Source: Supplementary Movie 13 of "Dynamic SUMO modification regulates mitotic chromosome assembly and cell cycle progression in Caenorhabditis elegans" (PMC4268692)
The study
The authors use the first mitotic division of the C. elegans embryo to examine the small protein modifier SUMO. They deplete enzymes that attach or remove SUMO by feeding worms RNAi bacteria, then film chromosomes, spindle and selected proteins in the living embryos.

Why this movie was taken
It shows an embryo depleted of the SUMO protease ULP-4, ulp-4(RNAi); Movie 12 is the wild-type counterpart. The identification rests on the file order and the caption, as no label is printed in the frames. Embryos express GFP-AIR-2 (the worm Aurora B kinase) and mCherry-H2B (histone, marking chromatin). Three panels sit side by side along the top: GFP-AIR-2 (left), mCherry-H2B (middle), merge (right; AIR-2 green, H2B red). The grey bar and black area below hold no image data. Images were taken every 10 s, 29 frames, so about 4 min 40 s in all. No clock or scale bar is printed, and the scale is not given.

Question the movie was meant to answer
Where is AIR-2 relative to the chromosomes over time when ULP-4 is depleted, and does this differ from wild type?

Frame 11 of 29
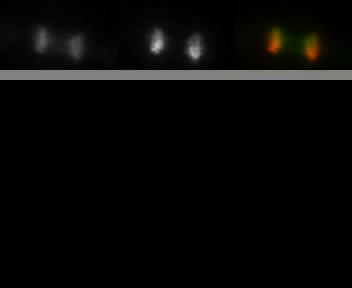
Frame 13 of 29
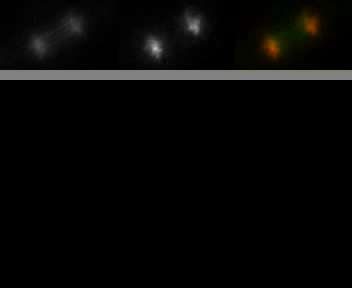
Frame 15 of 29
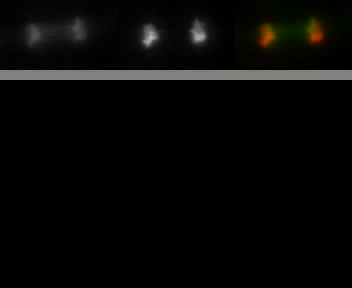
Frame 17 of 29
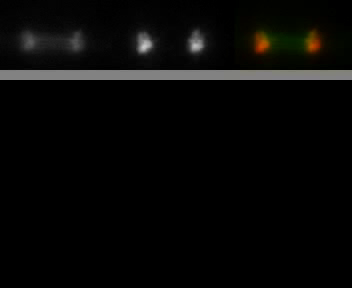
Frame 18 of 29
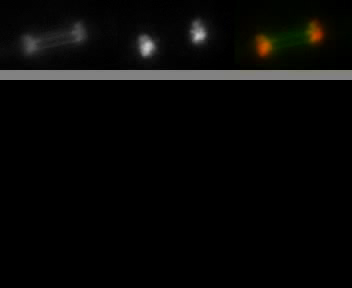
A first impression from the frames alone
AIR-2 binds full-length central spindle fibres without gathering at their middle. AIR-2 lies on streaks running nearly from set to set, and no central band forms in about 190 s, although the fibres gain AIR-2 over time. The earlier notes record a distinct bright middle in the wild-type movie by this stage. Microtubule binding and capture at the antiparallel overlap may therefore be separate steps, with only capture needing SUMO removal. Two other readings fit: the overlaps may be abnormally long, so AIR-2 marks them faithfully, or the carrier kinesin may load AIR-2 without transporting it to plus ends.

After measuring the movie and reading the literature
Without ULP-4, AIR-2 coats the whole midzone
In one filmed worm embryo depleted of the SUMO protease ULP-4, most of the AIR-2 (Aurora B) kinase does slowly leave the chromosomes but spreads along the whole lengthening spindle middle instead of a short central zone, and a supplementary figure of the same paper shows it gathering at the middle later, at telophase.

Limits first: the measurement rests on one ulp-4 movie and one wild-type movie, with no microtubule marker, so cause is untested.

At anaphase the Aurora B kinase AIR-2 normally leaves chromosomes and settles at the middle of the central spindle. The source paper says ULP-4 depletion prevents this. The first reader saw AIR-2 on fibres between the sets, with no central band.

That is in the pixels. Along the axis joining the histone-marked sets, after subtracting a chromatin-shaped component, the middle-to-quarter ratio is 0.84-1.00 in all 16 frames from 10 to 25 and 1.01-1.07 in frames 26-29; in wild type it climbs from 1.1 to 2.4. Meanwhile the chromatin share of AIR-2 falls from 57% to 30%, so most has left by the end. The paper's Fig. 6d stops at 90 s.

The clearest contrast is length. The wild-type zone keeps 21-25 px while the sets move from 29 to 53 px apart; the ulp-4 zone grows from 36 to 58 px. The midzone gains about twofold to frames 24-26, from 1.5-fold length and 1.3-fold density, then drops. Streaks match between the two quarters to frame 21, poorly later.

The interpretation is only partly supported. Supplementary Fig. 8c, apparently another ulp-4 embryo, shows streaks that shorten to the middle as nuclei round up, then a bright midbody. Focusing is postponed rather than lost, and unloading is slow too, so 'only capture needs SUMO removal' goes too far. Group data put ulp-4 mitotic exit at about 250 s (Fig. 1f); this movie ends near 230 s with a faint central excess.

I favour delayed unloading and focusing (about 60%). Two measurements speak against a plain delay: wild type never has so long a zone, and at an equal fraction of time to exit it is already focused (1.44 against 1.07). Overlong overlaps remain possible, since worm overlaps normally keep a constant length and depend on KLP-19, though the reported KLP-19 effect is small.

In yeast, changing INCENP phosphorylation shifts it from coating the spindle to central focus, so the kind of behaviour is known. The paper pictures the pattern (Figs 6b,c, S8c) without describing it. What remains new is the zone length against separation, in one embryo.

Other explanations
(a) First reader: binding and central capture separate, only capture needs SUMO removal, about 17%. For: coating without focus in 16 of 16 frames f10-25. Against: unloading is also slow; focusing occurs later under ulp-4 RNAi (Supplementary Fig. 8c), though incomplete depletion or other proteases could allow that. No SUMO-deficient AIR-2 was imaged in the material seen.
(b) Overlong antiparallel overlaps that AIR-2 marks faithfully, about 15%. For: zone grows with separation; wild-type worm overlap is of constant length (PMC10634869), as is the wild-type AIR-2 zone; KLP-19, which limits overlap, is a SUMO substrate (PMC5222697 abstract). Against: klp-19(RNAi) changes overlap only from 0.42 to 0.50 µm, while here the zone reaches more than twice the wild-type length in px. Untested, no overlap marker.
(c) Carrier kinesin loads AIR-2 without transport, about 5%. Against: in human cells a rigor MKLP2 traps the complex at the chromatin boundary, not along fibres. Untested in worm.
(d) Haze, blur or bleaching, about 3%. Against: chromatin subtraction and the wild-type positive control.

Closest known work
Nearest: PMC4268692 (source; passages and figures opened). Same experiment; pictures the coating and the later midbody, calls the early stage a failure to localize. Left as new: only the measured zone length against set separation, in one embryo, and the measured late unloading.
PMC3928436 (opened, passages): yeast INCENP/Sli15 coats the full anaphase spindle, the non-phosphorylatable 20A form focuses centrally. Same kind: coating and focusing change separately with a modification. Differs: phosphorylation, yeast.
PMC10634869 (opened, passages): worm overlap length constant in anaphase, longer after KLP-19 loss. Differs: no ULP-4.
PMC7337490 (opened, passages): MKLP2 moves the complex off chromatin; without it Aurora B stays on chromosomes. Differs: no fibre coating described in what I read.
PMC6679583 (opened, passages): SUMO affects AIR-2, BUB-1 and CLS-2 positions in oocyte anaphase. Differs: meiosis.
Not opened, abstract openings only: PMC6138424 and PMC5222697 (SUMO in oocyte meiosis), PMC9913629 (human Aurora B-SUMO declines from anaphase).

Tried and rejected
Haze as cause of flatness: H2B-shaped subtraction reveals no band before f26. But AIR-2 peaks slightly inside H2B, so subtraction may leave residue at the inner edges and lengthen the zone somewhat; zone length was not re-measured with another threshold or width. 'Never gathers': rejected by Supplementary Fig. 8c and weakened by f26-29. 'AIR-2 absent from midzone': rejected for late frames, about 70% of measured signal is off chromatin at f29. Pure delay: weakened by zone length. My earlier 'near-constant density': withdrawn, density rises about 1.3-fold to f24-26, then falls. SUMO in Movie 7: stays on chromatin, middle signal 0.57 (f18) to 0.19 (f32) of peak over a sloping background; cannot tell whether AIR-2 on fibres is SUMO-free. Movie 8: axis centring rough and its panels look opposite to the caption (left behaves as AIR-2), used qualitatively: plateau at f32-34, central peak by f40-44. Movie 9 gave no clear AIR-2 midzone.

